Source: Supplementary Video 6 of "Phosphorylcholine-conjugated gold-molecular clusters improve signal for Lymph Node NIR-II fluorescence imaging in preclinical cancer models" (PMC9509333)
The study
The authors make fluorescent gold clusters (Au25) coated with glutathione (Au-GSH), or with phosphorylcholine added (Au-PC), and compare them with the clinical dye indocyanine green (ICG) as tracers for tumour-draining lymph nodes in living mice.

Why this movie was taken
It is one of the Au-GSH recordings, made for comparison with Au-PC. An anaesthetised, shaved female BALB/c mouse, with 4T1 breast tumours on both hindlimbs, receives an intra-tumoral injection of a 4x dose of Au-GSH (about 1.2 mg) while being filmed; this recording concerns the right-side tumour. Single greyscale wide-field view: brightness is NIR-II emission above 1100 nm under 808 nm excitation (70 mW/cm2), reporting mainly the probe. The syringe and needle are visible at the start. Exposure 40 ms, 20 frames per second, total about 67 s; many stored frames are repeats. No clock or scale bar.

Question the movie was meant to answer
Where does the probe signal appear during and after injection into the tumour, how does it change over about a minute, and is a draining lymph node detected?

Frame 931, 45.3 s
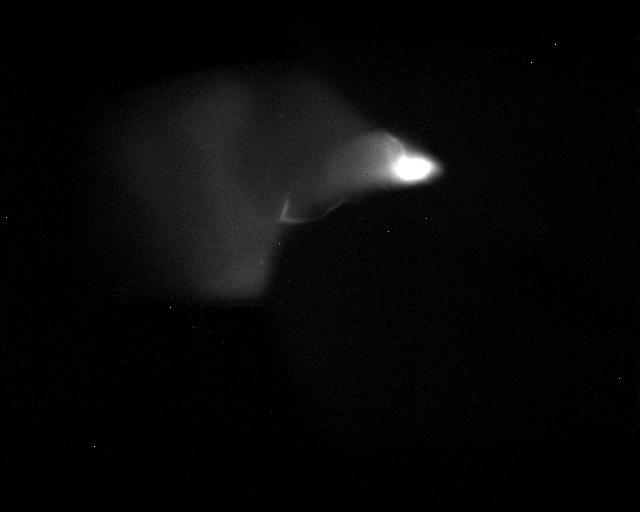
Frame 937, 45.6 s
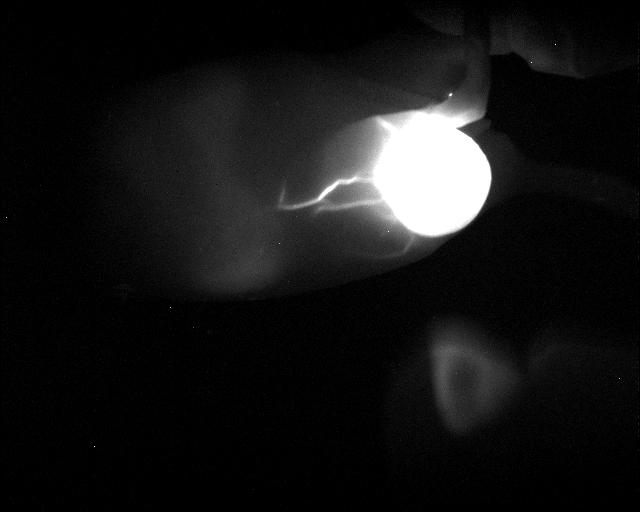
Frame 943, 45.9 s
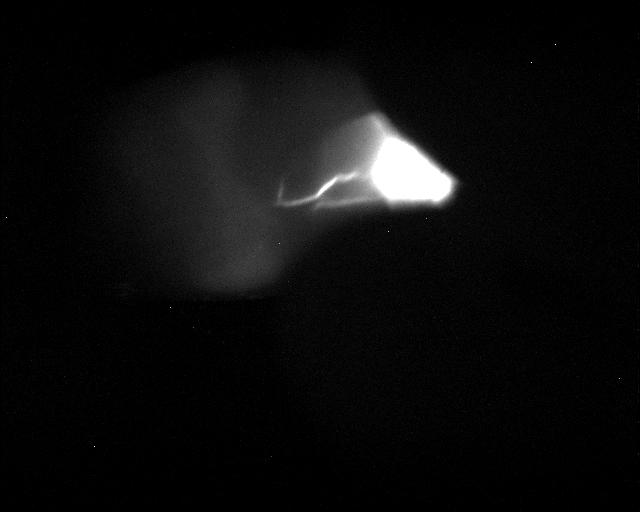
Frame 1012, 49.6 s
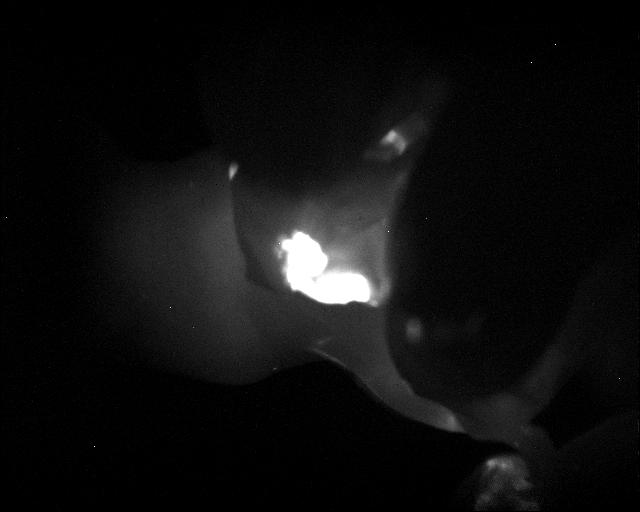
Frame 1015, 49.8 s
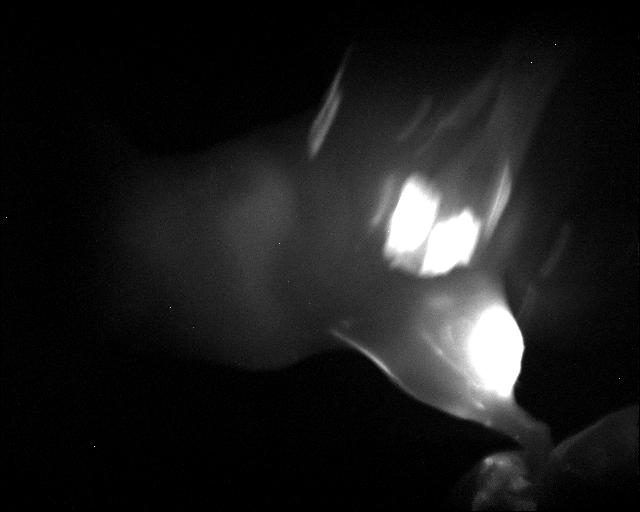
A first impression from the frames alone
A soft groin focus that survives wiping may be an inguinal node reached by Au-GSH within a minute. Seen: a compact, blurred focus stands apart from the depot at about 47-49 s and again at about 51-53 s, after an object swept the skin and nearby sharp specks were reduced. Thin thigh vessels end just short of it. Established knowledge: the inguinal node lies on the medial thigh drainage route in BALB/c mice. Inference: even the comparison probe may label a draining node early, and flank views would miss it. It looks weaker in the second view, which could mean poor retention but is confounded by limb position and depot glare.

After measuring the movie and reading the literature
Groin glow may be a draining lymph node
About 47 seconds into this one film a soft glowing spot shows under the skin of the injected groin and survives wiping; it may be the draining lymph node, which the paper already reports for this probe at three minutes, but a lymph vessel turning deeper is not excluded.

The tests that would settle this could not be run: nobody dissected this mouse, the depot was not shielded, and none of the three other Au-GSH films I opened gives a comparable groin view. So the identity of the spot is an inference from one event in one mouse.

The spot itself is real. When the mouse is turned belly-up, about 47 s into the film, a soft glow appears in the injected groin. It was fitted in all 30 usable sampled frames and moves with the skin. It reaches 108 grey levels over a background near 70 and is 12-17 pixels wide, against about 2-6 for small skin specks. It remains after wiping, and the opposite groin shows nothing by the same filter.

It looks weaker in the second view, but that says nothing about retention. Its brightness falls as more saturated depot faces the camera (Spearman -0.80, frames not independent), and it had already brightened and dimmed before it was covered for wiping.

I give the inguinal node about even odds. In its favour, 2 of 5 other films, both with Au-PC, show a similar round focus, one with a vessel running straight into it, and the fitted widths and contrasts are similar. The paper labels a focus headward of the tumour as the inguinal node, and superficial medial thigh lymphatics in BALB/c mice pass through that node.

Against it, the paper's ventral pictures put the node at the body edge near the flank fold, and its lateral pictures put it on the line running to the axilla. In this film a separate branching hook sits there, about 90 pixels headward of the spot. The thigh vessels also stop short of the spot. A collector turning deep towards the iliac node, a known route, therefore remains a serious rival at about 0.35. Leaked probe under the skin is not excluded either.

Most of the biological claim is already in print. The source paper cites this video for node imaging, gives a peak near 10 minutes at 2-4 times background, labels the node at 3 minutes for this dose and tumour, and shows signal in excised nodes at 10 minutes at the lower dose. Those lateral views also counter the idea that the flank view must miss it. What is left is a sub-minute groin spot in one animal; the paper gives a one-minute arrival for Au-PC only. That is a small timing detail of low interest.

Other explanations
1) A collector turning deep at the groin, or a node other than the labelled inguinal one, about 0.35. For: a deep medial route beside the femoral artery and an inguinal-to-iliac connection exist in BALB/c; vessels stop short of the spot; the flank hook fits the paper's node line better. Against: the spot is round and wider than the vessels. The Video 1 match does not separate these, since a vessel end could look the same there. 2) Leaked pocket or tumour lobe under the skin, about 0.10: wiping cannot exclude it; a similar focus in two Au-PC movies argues against. 3) Surface residue, about 0.03: against, survives wiping and is two or more times as wide as specks. 4) Reflection or lens ghost, about 0.01: against, follows the skin. 5) Joint uptake, about 0.01: the paper labels joints as a persistent late signal, and Au-PC films show a like focus.

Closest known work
PMC9509333 (source, opened) is nearest: Au-GSH in the inguinal node from 3 min, excised nodes positive at 10 min. What is left is a sub-minute belly-up spot in one mouse, of unproven identity. PMC5935665 (opened at passages): BALB/c hindlimb dye tracing; superficial medial route through the inguinal node and deep route to the iliac node; same anatomy, different dye, no tumour. PMC5897414 (opened by search words, no match; abstract): inguinal-to-axillary flow. PMC4345316 (not opened, abstract): glutathione gold clusters for radiotherapy, no node claim there.

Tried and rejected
Surface residue: disfavoured by width and wiping. Reflection: disfavoured by tracking. Poor retention: not supported, as amplitude follows posture. Identity with the flank hook: rejected, both visible at once (frames 952-955). Au-GSH repeat in Videos 7-9: brightened frames gave no usable groin view. Matching Au-PC foci: fitted, similar, but does not tell node from vessel end. Four literature searches found nothing closer than the source paper.

